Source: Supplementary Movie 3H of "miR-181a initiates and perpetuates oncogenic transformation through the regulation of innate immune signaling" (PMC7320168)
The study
The authors stably overexpress miR-181a, a scramble control, or miR-181a plus an antagomiR in patient-derived human fallopian tube cells, the proposed origin of most high grade serous ovarian cancers. The FT237 line was immortalized with hTERT, TP53 knockdown and mutant CDK4. They examine nuclei, division, genome stability and transformation.

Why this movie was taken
It is one of a set following nuclei and cell division in FT237 cells overexpressing miR-181a (pmiR-181a). Green is H2B-GFP, a histone fusion delivered by BacMam that marks chromatin. This is the merged version: green over a grey transmitted-light image of the cells (contrast method not stated for this movie). Single panel, Leica inverted microscope with incubation chamber, one image every 2 min; the printed clock runs from 0 to about 5 h 14 min. Scale bar 25 µm, as printed.

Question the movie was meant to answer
How do the chromatin and cell body of a miR-181a-overexpressing cell behave through division, and what do the resulting cells look like?

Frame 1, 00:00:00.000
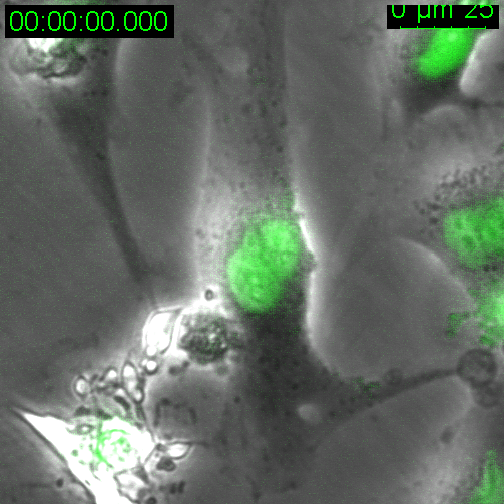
The central fallopian tube secretory cell is in interphase: it lies flat and spread, with long processes gripping the substrate, and its H2B-GFP chromatin is decondensed and fills the nucleus. H2B is built into nucleosomes, so the reporter follows DNA packing. In a normal division, chromatin would condense, the cell would round up, chromosomes would align on a bipolar spindle and separate, and a cleavage furrow would part two daughters with smooth, oval nuclei.

These cells enter that process with weakened safeguards. p53 knockdown relaxes the arrest that usually follows DNA damage or failed division, and mutant CDK4 resists CDK inhibitors, favouring entry into S phase. The movie asks what division looks like when miR-181a is added to that background.

This nucleus is already abnormal before any division. It is about 30 µm long and has two lobes meeting at a notch, which could mean one deeply indented nucleus or two overlapping nuclei in a shared cytoplasm. Either could be left by an earlier faulty mitosis or cytokinesis, though a weak nuclear envelope could also produce lobing, and one frame cannot decide. Nearby, a shrunken, refractile cell surrounded by vesicles is probably dying, so the culture also contains stressed cells.

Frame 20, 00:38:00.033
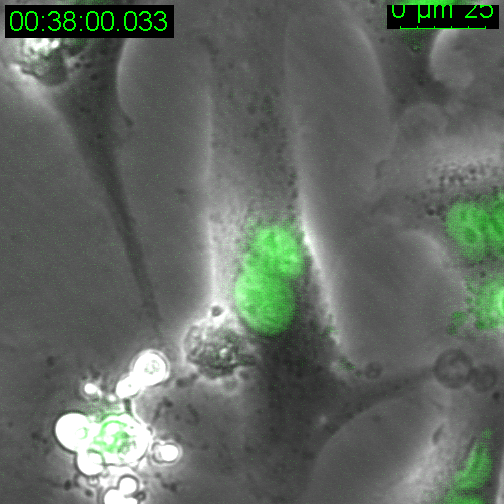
The central cell stays in interphase while its nucleus changes shape. The body remains spread, and H2B-GFP shows the same decondensed chromatin with no sign of mitotic packing. Over 38 minutes the nucleus lengthens from about 28 to 32 µm: its notch deepens and the two lobes slide along the cell, becoming a smaller and a larger oval that still meet. Microtubule motors and actomyosin probably move them. Because no mitosis occurred, this is not chromosome segregation. H2B-GFP runs across the junction at about the same level as in the lobes and never doubles there, which argues against two stacked nuclei. One deeply folded nucleus opening at its notch, or two nuclei pressed side by side, would both fit. A neighbour at the edge also shows more than one rounded nuclear lobe as it comes into view.

The refractile cell is carrying out its death: its pointed extension retracts between about 12 and 26 minutes, and its fragments round into large blebs. Its H2B signal stays patchy and ring-like, without a metaphase plate, which argues against mitotic rounding. Apoptosis is likely, with caspase-activated ROCK1 driving contraction, but no death marker confirms it.

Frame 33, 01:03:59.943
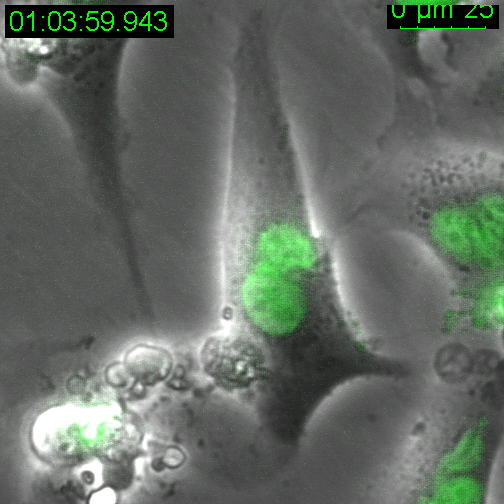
The central cell is pulling in its spread edges, and its chromatin is probably beginning to condense. From about 56 minutes its long process narrows from roughly 23 to 14 µm, its lower margins turn concave, and its body tapers to points that still hold the substrate. Actomyosin contraction with loss of adhesions probably drives this. It could be the start of mitotic rounding, in which CDK1 weakens focal adhesions, but ordinary migratory retraction looks the same. The two nuclear lobes remain joined or pressed together. Their H2B-GFP texture coarsens gradually from about 0:48, to roughly 1.7 times its earlier contrast by 1:04, while a neighbour's nucleus shows no such trend. Early prophase condensation would explain this, and would put the chromatin change slightly ahead of the retraction, but no separate chromosome threads are resolved yet.

The dying cell moves from blebbing to loss of membrane integrity. One bleb fades by 52 minutes, then between 60 and 64 minutes several others abruptly turn from highly refractile to pale, thin-walled ghosts. Such bodies probably ruptured and lost their dense cytoplasm, as in secondary necrosis, when apoptotic remains are not engulfed. The H2B signal left in the main body is now a smaller, irregular patch, consistent with collapsing chromatin.

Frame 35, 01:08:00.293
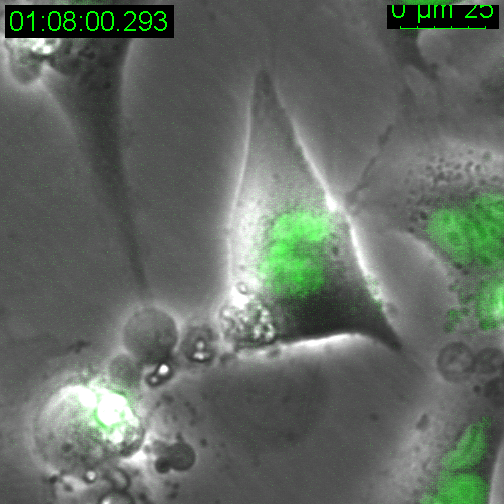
The central cell abruptly lets go of most of its anchorage and contracts toward its middle as its chromosomes condense, so mitotic entry becomes likely. Its lower tail retracts nearly 30 µm in four minutes, mostly in the first two, and its long upper process shortens to a point, while one lower corner still holds. This fits stored actomyosin tension released as adhesions fail. Loss at both ends favours mitotic rounding over migration, which usually frees only the rear. A granular body beside it travels with the margin, so it is probably attached or partly engulfed.

The H2B-GFP mass is drawn about 10 µm along with the body. Its area falls from about 400 to 310 µm² while its signal brightens and breaks into coarse clumps, and the notch opens into a C-shaped outline. Chromosome condensation explains shrinking and brightening together; a nucleus merely lifting out of focus would blur and dim. The two lobes remain joined along the spine of the C. No plate is visible.

The dying cell's main body now loses integrity too, swelling into a pale, round balloon with residual H2B signal gathered at one side. Water entry through a leaky membrane would explain this, supporting secondary necrosis.

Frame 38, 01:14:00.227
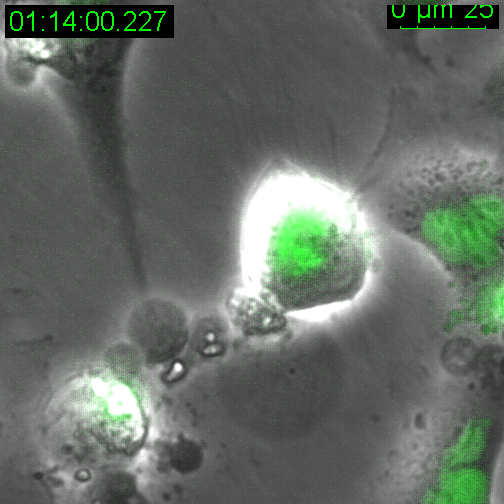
The central cell now rounds up and enters mitosis. Its upper point keeps shortening, the last lower corner lets go between 1:10 and 1:12, and by 1:14 a body about 80 µm long has drawn into a thick, strongly refractile dome of roughly 45 µm. Fine retraction fibres stay behind on the substrate above it. In other cells, such fibres keep a mitotic cell tethered and help orient its spindle, while cortical actomyosin and osmotic pressure drive the rounding.

The H2B-GFP chromatin condenses further. It shrinks from about 310 to 200 µm² and brightens by roughly 40%, and its clumps join into a thick, C-shaped arc about 18 µm long around a dim centre. In other human cells, prometaphase chromosomes gather into a rosette as they attach to the forming spindle (PMC5832872). An open arc could be such an arrangement seen obliquely, or simply the notched nucleus keeping its outline, since no envelope or spindle marker is present. The two former lobes have condensed as one continuous mass, so all the chromosomes probably share one cytoplasm and spindle.

The granular body now lies outside the retracting margin, which favours attachment over engulfment.

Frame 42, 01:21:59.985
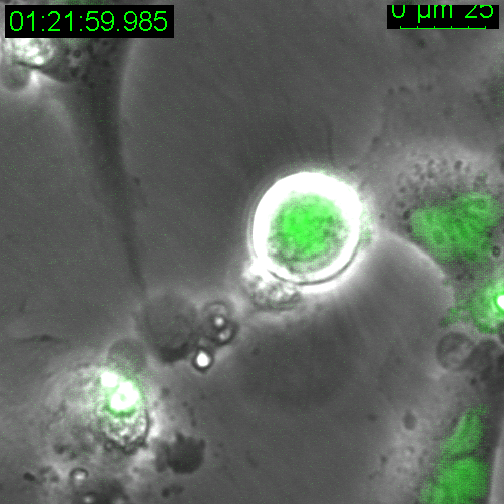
The central cell completes its rounding and holds a steady sphere while its condensed chromosomes gather at the centre, so it is in prometaphase. Its flat lower margin lifts and closes between 1:14 and 1:18, and by 1:20 a body about 45 µm long has become a smooth, refractile ball of roughly 32 µm. Pressure balanced by an evenly tensed actomyosin cortex would give this shape. The lack of blebs argues against apoptotic contraction like its neighbour's. The granular body is pulled along with the margin, so it is still attached.

The H2B-GFP arc closes up without spreading. Seen without the bright cell overlay, it is a compact mass about 17 by 15 µm, with a spine and two short arms in a V or Y shape, surrounded by faint, diffuse signal. Chromosomes moving in from both ends of the arc would close it this way. A Y-shaped mass would also fit chromosomes pulled toward more than two poles, as in tripolar spindles, but a tilted ring could look the same.

The dying cell's balloon fades and collapses, probably because its membrane no longer holds fluid, leaving H2B-positive remains in compact clumps.

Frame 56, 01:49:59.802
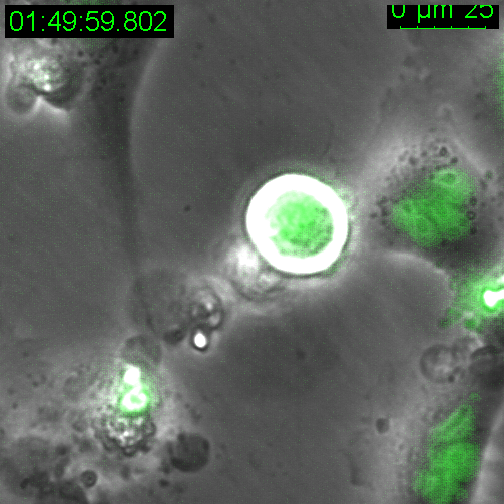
The central cell holds its mitotic state for these 28 minutes, with no anaphase, elongation or cleavage furrow. The body only tightens from about 32 to 30 µm, so cortical tension and internal pressure appear sustained, and the lack of blebbing still argues against apoptosis. Without the cell's bright overlay, H2B-GFP shows the chromosomes aligning: by about 1:30–1:34 the Y-shaped mass closes into a bar whose bright core is about 13 by 8 µm, and it keeps that form and orientation to 1:50. A fainter shoulder persists on one side. A metaphase plate seen nearly edge-on would fit the bar; the shoulder could be a third arm, unaligned chromosomes or tilt.

The spindle assembly checkpoint is probably restraining APC/C, preserving cyclin B and cohesion until kinetochores attach. About half an hour is still within the range other human cells need, so a delay is not proven, but extra spindle poles could slow attachment.

The neighbour beside it stays spread in interphase. As its nucleus comes fully into view, H2B-GFP shows several rounded lobes. A multilobed nucleus or several nuclei would fit, perhaps from an earlier faulty division, so abnormal nuclei are not unique to the central cell.

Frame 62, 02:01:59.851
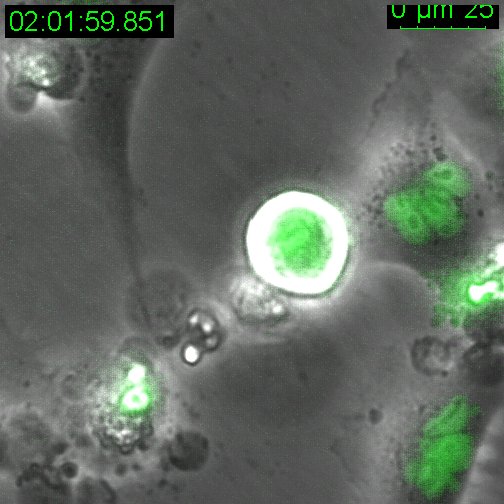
The central cell stays rounded for another 12 minutes, still without anaphase, elongation or furrowing, so it has now been a full sphere for about 40 minutes, which is within the range of normal human mitoses. Its cortex keeps a diameter near 30 µm without blebbing. H2B-GFP keeps its bar-like, probably metaphase form until about 1:58. By 2:02 the fainter shoulder has brightened and the mass has widened toward a triangle, its area rising from about 195 to 240 µm². No sets have separated. The plate may be tilting as the spindle turns, or a third arm of chromosomes may be coming into the focal plane; no spindle marker distinguishes these.

The cell drifts about 5 µm toward the attached granular body, which moves the same way. The weakly anchored cell is probably being tugged by remaining tethers.

The spread neighbour's H2B-GFP now separates more clearly into at least four rounded lobes with bright rims, strengthening the case for multinucleation or severe lobing. They persist without mitotic rounding, so they are not chromosomes segregating in this interval.

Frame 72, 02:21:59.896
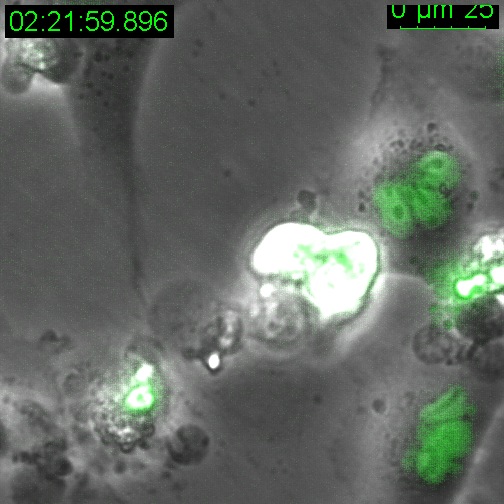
The central cell enters anaphase and begins an abnormal, multipolar cytokinesis. It stays round until about 2:12, some 50 minutes after completing its rounding; one scramble-control cell in a companion movie starts furrowing about 20 minutes after it becomes round, so this mitosis may be prolonged. H2B-GFP, seen without the bright overlay, loosens at 2:14. At 2:16 one set starts to leave the mass, and by 2:18–2:20 it lies 16–17 µm away in the left lobe. The rest stays as one bar about 18 µm long across the other two lobes. So chromosomes segregate, but the right and lower shares are not yet resolved.

The cortex turns angular by 2:16, indents by 2:18, and by 2:22 has divided a body about 37 µm wide into three broad lobes. A bipolar spindle would normally place one equatorial furrow, with RhoA driving actomyosin contraction there. Three lobes with clefts between them suggest more than two spindle poles, perhaps from extra centrosomes. In other cells, loss of p53 function makes tetraploid cells more prone to multipolar mitosis (PMC3208627). Directed chromosome movement within minutes of furrowing argues against mitotic slippage and early apoptosis. No daughter has separated yet.

The neighbour's multilobed nucleus persists, still without mitotic rounding.

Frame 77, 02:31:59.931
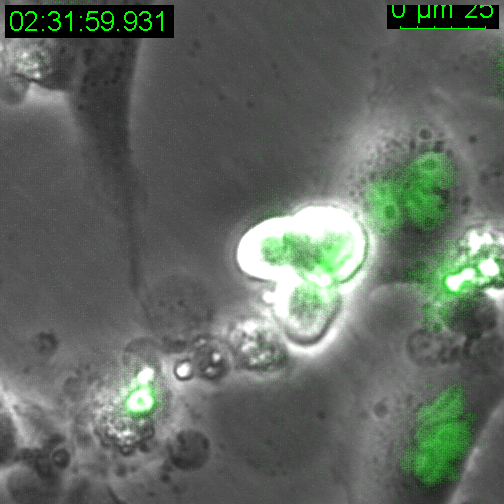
The central cell is now cutting off one of its three lobes, and its chromosomes resolve into three shares, which favours a multipolar anaphase and cytokinesis. The lower lobe pushes out and a cleft isolates it by 2:24; by 2:32 it is a rounded compartment about 20 µm across, joined to the larger body by a short neck. Actomyosin constriction probably drives this. The other two lobes stay broadly joined in a body about 38 µm wide, so they could end as one binucleate cell.

H2B-GFP now lies in the lower lobe and in both upper lobes, as tripolar segregation would predict. Between 2:24 and 2:30 a dimmer third mass can be told apart in the lower lobe, roughly 10 µm from the brighter right-hand one. The left mass lies farther off, and the signal dips between it and the others. By 2:32 the lower and right masses again form one bar about 19 µm long, so chromatin may still span their neck, or the lobes may be swinging over one another.

Smooth blebs swell at the outer margins at about 2:24–2:28 and are gone by 2:30. In other dividing cells, polar blebs relieve cortical pressure during furrowing. Their recovery and the unfragmented signal weaken, but do not exclude, apoptosis. Abscission is not visible.

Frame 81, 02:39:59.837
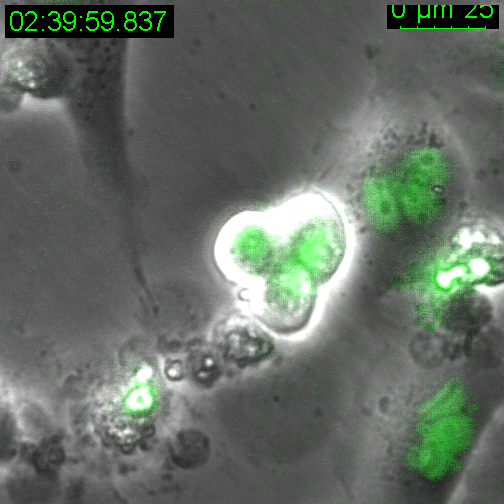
The lower lobe swings back against its partners while the cell probably passes through telophase. A sharp boundary marks its junction with the right upper lobe until about 2:38, and a bright, lens-shaped zone lies between the two lobes' curved edges, as expected where two thick lobes overlap. The boundary fades only at 2:40, as the visible junction widens from about 12 to 19 µm. Lobes rolling over one another would hide the border this way. A cleavage starting to reopen is possible but less well supported, because the fading is so brief and follows visible overlap.

The left H2B-GFP mass is now a clear, compact body about 14 by 12 µm, 18–19 µm from the brightest right-hand chromatin, and the signal between them drops to about a third of its level. The right and lower chromatin still form one bar, about 21 by 10 µm and brighter at its right end. Tripolar segregation still fits, although no spindle is labelled, but this pair may be overlapping, bridged or incompletely separated. If the furrows fail, the masses could become nuclei in one cytoplasm. No abscission is visible, and the chromatin has not fragmented as in apoptosis.

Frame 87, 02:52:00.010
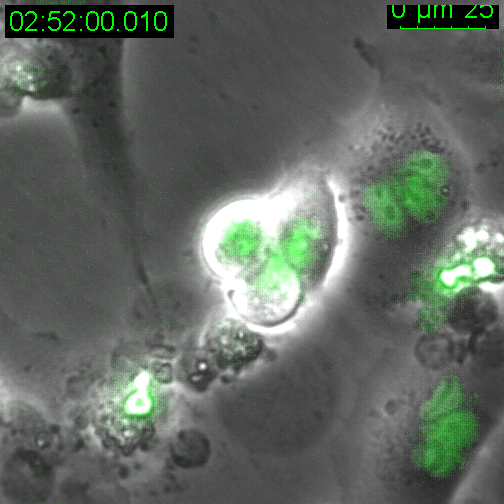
The central cell is leaving mitosis: its right lobe begins to re-adhere and spread while the other two stay rounded. From about 2:44 this lobe loses refractility, lengthens to nearly 40 µm and draws out a point toward the multilobed neighbour. Falling CDK1 activity normally lets focal adhesions rebuild and cortical tension relax, so this respreading further weakens apoptosis.

From 2:42 the lower lobe again shows a sharp, curved border against the right lobe and becomes a ball about 20 µm across, pulled in against its partners. The prompt return of the border supports lobes sliding over one another and weakens a regressing cleavage. A border seen from above could be either a finished furrow or simple overlap, so abscission remains unproven.

The shared right-and-lower H2B-GFP bar now bends and constricts, and by 2:50–2:52 it resolves into a right mass and a roughly triangular lower mass about 7 µm apart at their brightest points. The left mass keeps its size. Three nuclei, one per lobe, are therefore taking shape, but signal between the right and lower pair stays above 80% of their peaks, so a chromatin bridge or overlap remains possible.

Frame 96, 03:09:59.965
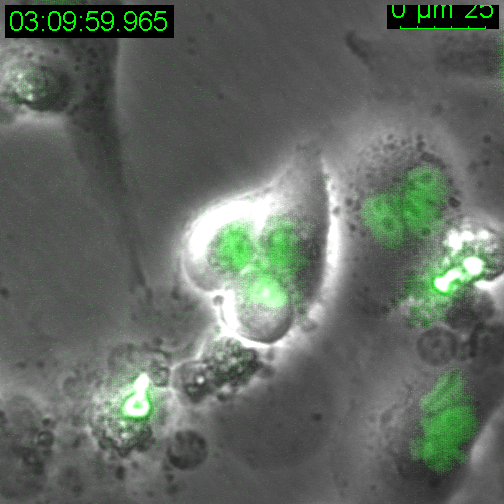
The central cell's mitotic exit now extends to all three lobes, at different rates. The left lobe loses much of its refractility from about 3:00 and pushes a thin, flat margin roughly 6 µm outward, while the right lobe lengthens to about 45 µm. Renewed adhesions and actin-driven protrusion probably flatten them. The lower lobe pales but stays domed, advancing about 5 µm as the attached granular body shifts ahead of it.

H2B-GFP supports three nuclei forming, one per lobe, with centres now 11–14 µm apart. The three carry nearly equal total signal, about a third each, so no lobe is chromatin-poor, although this cannot show which chromosomes each received. The right mass, in the lobe that spread first, dims and lengthens, as early decondensation or flattening would predict. The left and lower masses stay more compact; the lower one only looks brightest where it lies in its refractile lobe.

A nearly complete border around the lower lobe favours a separate compartment, and a cleft persists between the upper lobes. All three masses still cluster near the shared junction, with faint signal between them, so neither abscission nor the absence of chromatin bridges is established.

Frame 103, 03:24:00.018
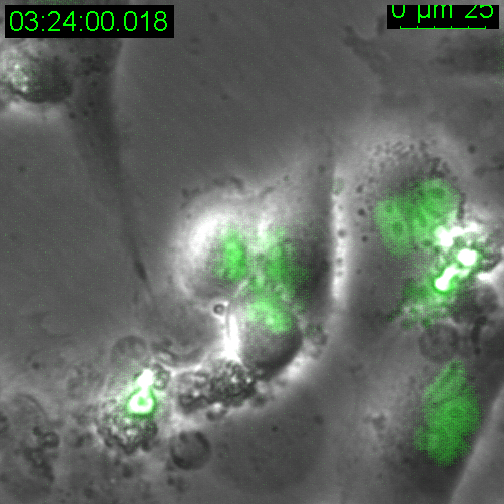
The three lobes continue their mitotic exit, and the lower one now flattens and moves off most clearly. From about 3:12 its tip draws to a point against the granular body, and by 3:24 its far margin has advanced roughly 10 µm, so new adhesions and actin protrusion are probably pulling it outward. The left lobe loses more refractility behind a thin, ruffled margin, while the right lobe's flat edge widens beside the lower one.

The lower lobe's H2B-GFP shifts about 6 µm with it and dims by about a fifth, as does the right lobe's, whose signal also stretches to about 20 µm. This fits decondensation, although flattening also alters focus. The left mass keeps its brightness and looks narrower and elongated, so it may be decondensing later; smooth, rounded nuclei have not yet formed in any lobe.

The lower mass moves only about 3 µm farther from the left mass, and grainy signal still lies among all three. The lobes may therefore remain connected by cytoplasm or chromatin, although overlap could look the same; abscission is still unproven.

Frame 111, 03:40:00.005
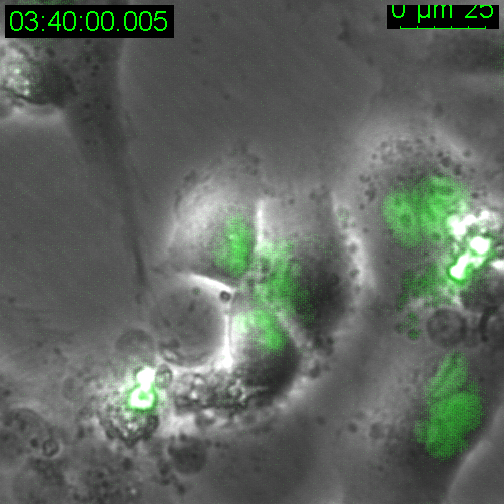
The three lobes increasingly behave as separate, interphase-like compartments. The left one changes fastest from about 3:32: it loses most remaining refractility, fans out and pulls its lower edge taut between an outer point and the shared junction. Actin protrusion and new adhesions probably stretch it, with contractile bundles tensioning that edge. The right lobe bulges about 6 µm toward its multilobed neighbour, whose nuclei shift slightly away, while the lower lobe flattens against the granular body.

A sharp border now lengthens between the upper lobes, and a pale seam opens between the lower and right lobes. This strengthens the case for three-way cytokinesis and weakens the idea that the upper two remain one binucleate cell.

H2B-GFP in the left lobe broadens into an oval roughly 12 by 18 µm, consistent with decondensation into a nucleus. The lower signal stays two-lobed and the right one grainy, poorly outlined and spread over about 20 µm, perhaps an irregular or fragmented nucleus, or defocus. Grainy signal still reaches the junction, so a thin bridge remains possible and abscission unproven.

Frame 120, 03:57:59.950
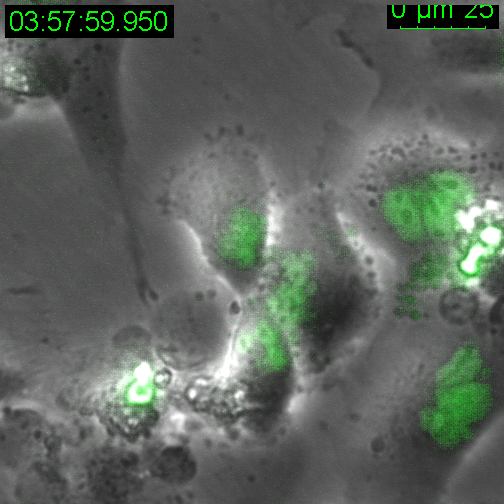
The three lobes keep settling into interphase as separate cells, and the left one now polarizes. Between about 3:46 and 3:52 it releases its outer lower anchorage, swinging its taut edge inward, while its far margin advances roughly 5 µm away from the junction. This leaves a wedge tapering to the shared point, as if actin protrusion pulls forward while a tether or residual adhesion holds the rear.

H2B-GFP in this lobe forms a fuller oval of about 13 by 17 µm, consistent with further decondensation. The lower lobe's chromatin shifts about 5 µm outward and resolves into an elongated mass plus a small, ring-like body beside it, possibly a micronucleus formed from lagging chromosomes, though a nuclear lobe could look the same. The right lobe's signal stays irregular and pitted, favouring a lobed or fragmented nucleus.

A sharper border now separates the lower and right lobes, further supporting three-way cleavage. No clear chromatin strand crosses to the left lobe, but all three still meet at the junction, so abscission remains unproven.

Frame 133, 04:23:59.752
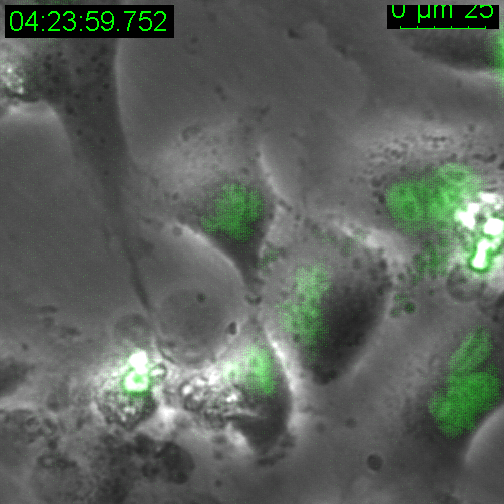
The three daughters now pull apart from their shared junction, strengthening the case for a three-way division. The left and lower cells draw into opposing tapers, and their nuclei move from roughly 31 to 46 µm apart. By about 4:12–4:24 only a thin, beaded neck seems to link them, probably stretched as both cells migrate outward. It could be an intercellular bridge with midbody material or merely a retraction fibre, so abscission is still unproven. The lower cell's tip advances about 6 µm, and a pale gap separates it from the right cell.

H2B-GFP no longer visibly joins the lower and right nuclei, arguing against a persistent thick chromatin bridge there. The lower nucleus keeps its small ring-like companion as it moves, supporting a micronucleus. The right nucleus stays elongated and pitted, and a faint patch remains near the left cell's tail, perhaps stray chromatin or granule fluorescence. The left nucleus broadens but stays irregular. Respreading has therefore not restored smooth, oval nuclei.

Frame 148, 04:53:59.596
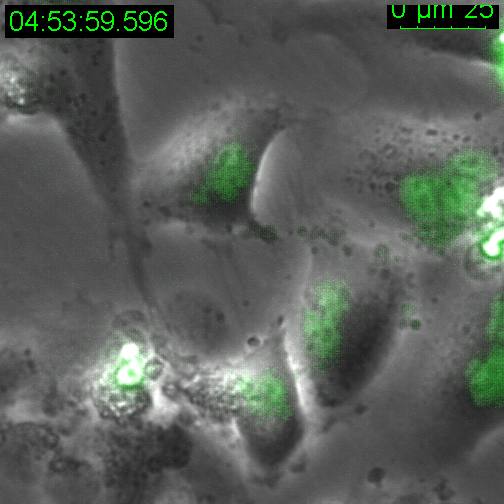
The left and lower daughters lose their last visible link, which makes complete separation of this pair likely. The beaded neck persists at 4:28 but is gone by 4:34, and the left cell's tail recoils about 13 µm. Opposed migration probably loaded the neck until it gave way, though this could be a retraction fibre detaching, not abscission. The left cell then becomes a broad triangle with taut, concave edges and moves away, while the lower cell keeps a point toward the old junction; their nuclei are now about 66 µm apart. The right cell still abuts the lower one, so its separation is less certain.

H2B-GFP shows no strand between the nuclei. The right nucleus remains pitted and lobed, the left irregular, and the lower still has a small adjoining body, so interphase has not restored smooth ovals. The faint patch at the left cell's tail follows dark granules, like those beside the right cell, favouring granule fluorescence over stray chromatin. The neighbour stays multilobed.

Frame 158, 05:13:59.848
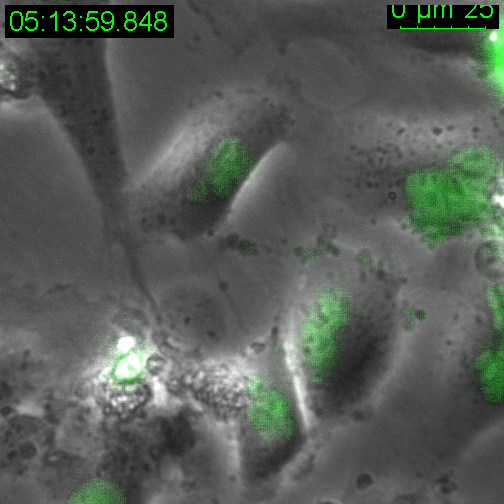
The three daughters finish the movie as separate-looking interphase cells, with no sign of refusion. The left cell retracts its rear corner about 10 µm from roughly 5:04, turning from a triangle into a slanted spindle and leaving the granules trailing. Adhesion release and actomyosin contraction probably drive this. The lower cell's nucleus moves outward, now about 72 µm from the left one. A bright seam still divides the lower and right cells with no H2B-GFP visibly crossing it, though full abscission there is unproven.

The nuclei remain irregular. The left keeps a faint lobe at one end, and the right stays long and notched. Its persistent dark pits could be reformed nucleoli excluding chromatin, so my reading of fragmentation was too strong. The lower nucleus's small companion is less distinct, making a lobe as plausible as a micronucleus.

A tripolar division best fits the sequence; whether the cell began with two nuclei or one deeply notched nucleus stays open. The three daughters took roughly equal shares of H2B-GFP chromatin, but a three-way split can still distribute individual chromosomes unevenly. Without labelled spindles, chromosome counts or a control here, aneuploidy and miR-181a's role cannot be established from this cell alone.

